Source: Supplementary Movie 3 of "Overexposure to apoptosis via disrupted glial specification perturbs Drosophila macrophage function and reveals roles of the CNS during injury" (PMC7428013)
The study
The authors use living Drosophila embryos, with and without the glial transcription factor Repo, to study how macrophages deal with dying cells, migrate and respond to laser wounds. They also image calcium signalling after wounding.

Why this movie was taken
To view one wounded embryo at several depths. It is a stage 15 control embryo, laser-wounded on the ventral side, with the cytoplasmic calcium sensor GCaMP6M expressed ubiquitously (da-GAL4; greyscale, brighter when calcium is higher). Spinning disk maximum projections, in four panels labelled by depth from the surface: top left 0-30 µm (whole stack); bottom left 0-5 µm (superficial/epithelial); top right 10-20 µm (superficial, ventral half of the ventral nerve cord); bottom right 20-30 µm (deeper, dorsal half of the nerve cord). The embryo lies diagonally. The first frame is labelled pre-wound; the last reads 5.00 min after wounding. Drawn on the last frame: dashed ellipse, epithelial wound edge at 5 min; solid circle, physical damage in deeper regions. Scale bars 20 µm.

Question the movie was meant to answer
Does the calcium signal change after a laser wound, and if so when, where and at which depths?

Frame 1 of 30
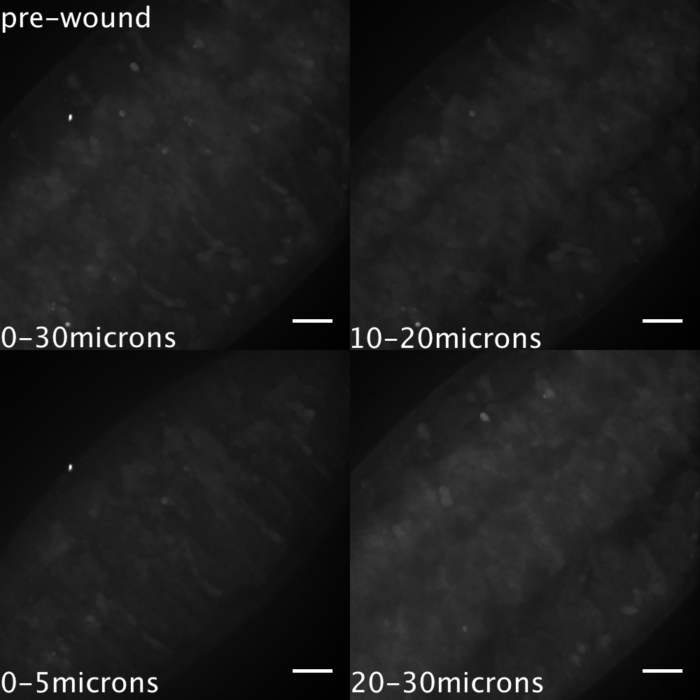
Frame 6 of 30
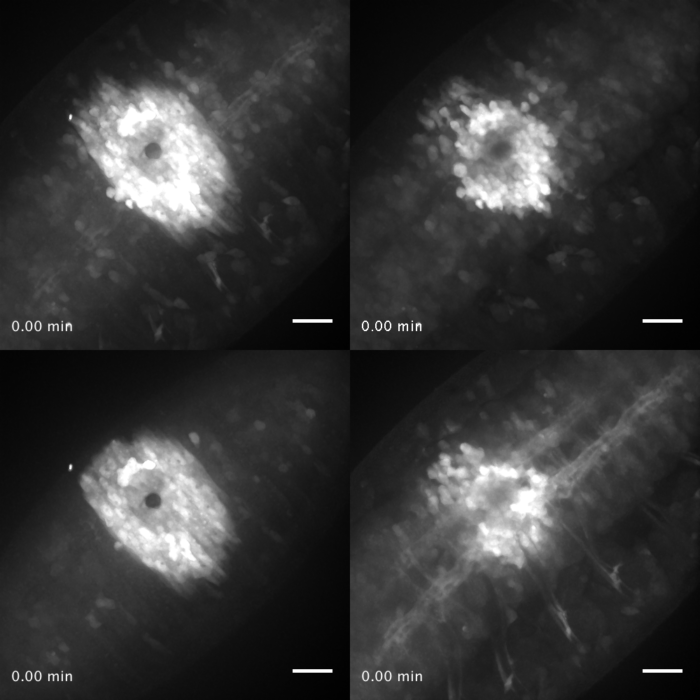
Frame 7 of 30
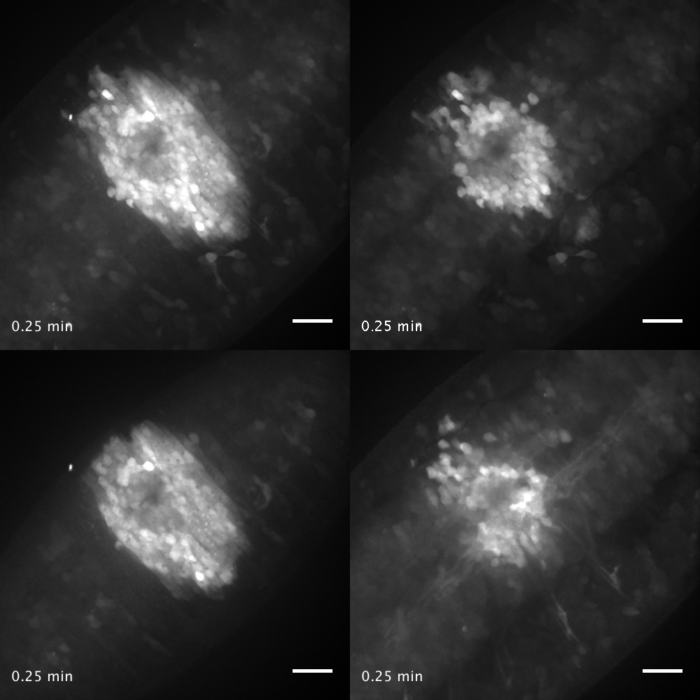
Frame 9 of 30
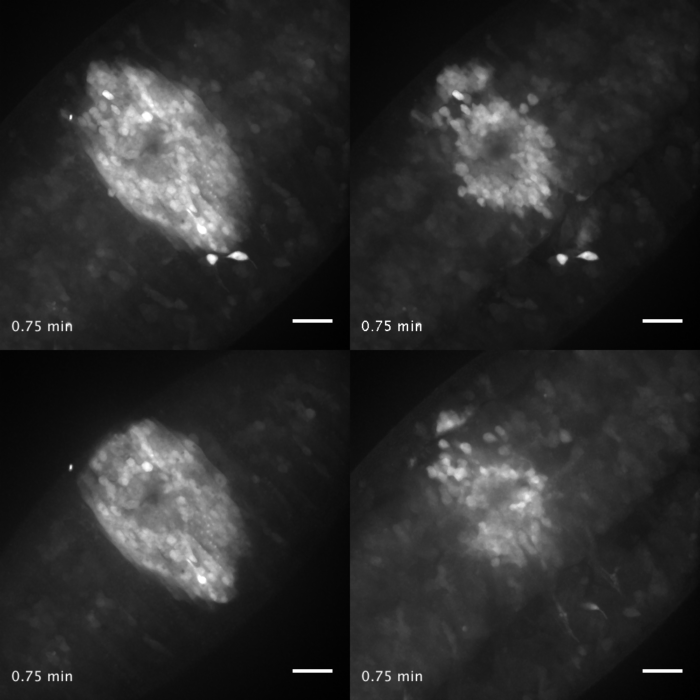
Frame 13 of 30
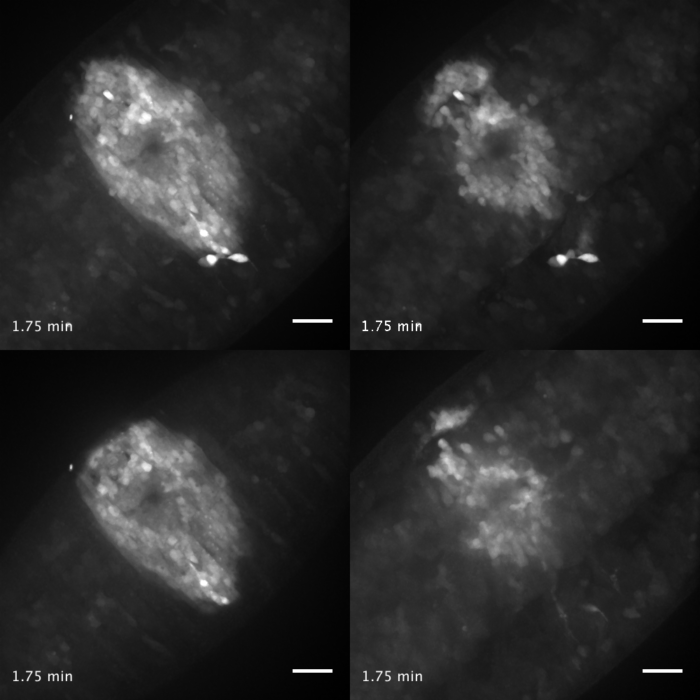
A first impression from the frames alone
Brief long-range calcium flash along axon tracts and nerves, separate from the local wound response. Seen: at 0.00 min the paired longitudinal tracts and several lateral nerves are bright across the field, far outside the cell cluster around the damage. Most of this is gone by 0.25-0.75 min, while cord cell bodies and epidermis stay bright for minutes. Inference: excitation spreading along axons, probably through depolarisation and voltage-gated calcium channels, would explain the reach and fast decay. A gap-junction wave would have to be unusually fast. Glia along the tracts could contribute. The injury signal could therefore reach distant segments before any epidermal wave does.

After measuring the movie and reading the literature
Wounding makes nerve tracts flash far away
When a fly embryo is wounded by laser, calcium signal rises at once along nerve tracts at least about 97 micrometres away and has mostly faded 15 to 30 seconds later, an axon response the authors already reported, and these movies cannot show how it spreads or that it is separate from the local wound response.

What cannot be answered comes first. These files have no channel block, no fast imaging and no wound that spares the cord, so how the signal spreads is untested. The separateness of the axon signal was tested and came out ambiguous.

The flash itself is real. In this stage 15 embryo, the first image after the laser shows tracts and lateral nerves lit in the deep nerve cord. The stronger tract stands above neighbouring cord in 26 of 26 bins between 31 and 97 µm from the wound; 2 of 26 remain so at 45 s. Beyond 51 µm, 27% of the excess is left at 15 s and 3% at 30 s. The second tract is weaker, 16 of 26 bins, and 3 of 4 lateral nerves keep half or more of their signal at 15 s, so the flash is not equally brief everywhere. Background outside the embryo barely changes and the pattern persists at 15 s, against laser light. The epidermal signal spans only about ±35 µm along the body axis.

The fibres are probably neuronal (inference). Neuron-only GCaMP shows distant peripheral fibres, 30 of 35 segments falling below half by 15 s; 2 of 2 glia-only embryos show no rise at the field ends. Those fields are short, and there is one embryo of each type.

Is the axon signal separate from the local response? In the neuron-only embryo, cord cell bodies also fade faster farther away (rho -0.67, n = 41), and beyond 60 µm 18 of 27 cell bodies fall below half by 15 s, against 23 of 26 fibres. At matched distance, fibres keep 0.14 less than all cell bodies (CI 0.03-0.24), which favours the reader. Against cord cell bodies alone the difference is 0.08 with an interval including zero. Distance and cell part cannot be separated with one embryo.

Depolarisation with calcium entry is plausible: calcium channels are needed for the response to dendrite cuts in larval neurons. The same paper shows that violent laser cuts raise calcium in uncut neurons, so pressure is a serious rival (PMC11379402). Whether stage 15 axons are excitable enough was not settled by the papers read.

The source paper already has the core. Fig 7g prints this frame as 'axons', the text calls the axon changes 'particularly striking', Fig 8d shows neurons alone, and the text describes transient responses transmitted beyond the wound. Supplementary Figure 3 shows only lasting signal at the wound. What is left as new is a decay time and a reach in one embryo, so the score is low.

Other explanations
1) Laser cavitation/pressure opening channels in distant neurites, about 30%. For: immediate, amplitude falls with distance (rho -0.69 along the tract), and PMC11379402 reports that 'explosion' cuts beside a neuron raise its calcium. Against: epidermis stops near 35 µm and glia near 36-46 µm along the axis while fibres respond beyond 90 µm, so neurons would have to be more sensitive.
2) Transmitter, ATP, potassium or neuronal gap-junction relay, about 25%. For: authors cite ATP/P2Y and NMDA-receptor precedents. Against: no advancing front, but 15 s sampling could miss one.
3) Calcium diffusing from cut ends, under 5%: too slow over 100 µm (established knowledge), and the profile fades with no later filling.
4) Glial signal, about 7%: against, 2 of 2 glia-only embryos; limited field is the caveat.
5) Light scatter, laser flash, motion or focus, under 3%: against, checks and the repeat in a check.

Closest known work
PMC7428013 (source, opened): nearest. Same embryo, same axon flash, same claim of signalling beyond the wound. Left as new: only the tract's 15-30 s decay and measured reach, from one embryo.
PMC11379402 (opened): fly larval sensory neurons; seconds-scale calcium rise after axon or dendrite cuts; voltage-gated calcium channels needed after dendrite injury; 'explosion' cuts raise calcium in uncut neurons. Differs: single larval peripheral neurons, no nerve cord tracts.
PMC3264548 (opened): rapid calcium spread after laser cutting a dendrite in fly larvae. Differs: single sensory neuron.
PMC3629559 (opened): gap-junction calcium flash in wounded fly embryo epidermis, several cell rows. Differs: no axon response in passages read.
PMC1679800 (opened): passages found gave no stage 15 recordings, so it does not settle excitability.

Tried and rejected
Laser flash or scatter: rejected. Repeated frames: only in the pre-wound and end holds. Glial origin: not favoured. My first reading, that distance accounts for most of the fast fading: weakened by the matched test in a check. The earlier pixel comparison that seemed to equalise decay in Movie 3 may be contaminated by tract blur. Front speed: not measurable, signal already extended in first frame. Automatic fibre/body split is crude. Glial decay goes below baseline because background falls, so glial kinetics were not used. Searches for excitability onset gave no stage 15 test; a nerve-cord wound search returned the source paper.

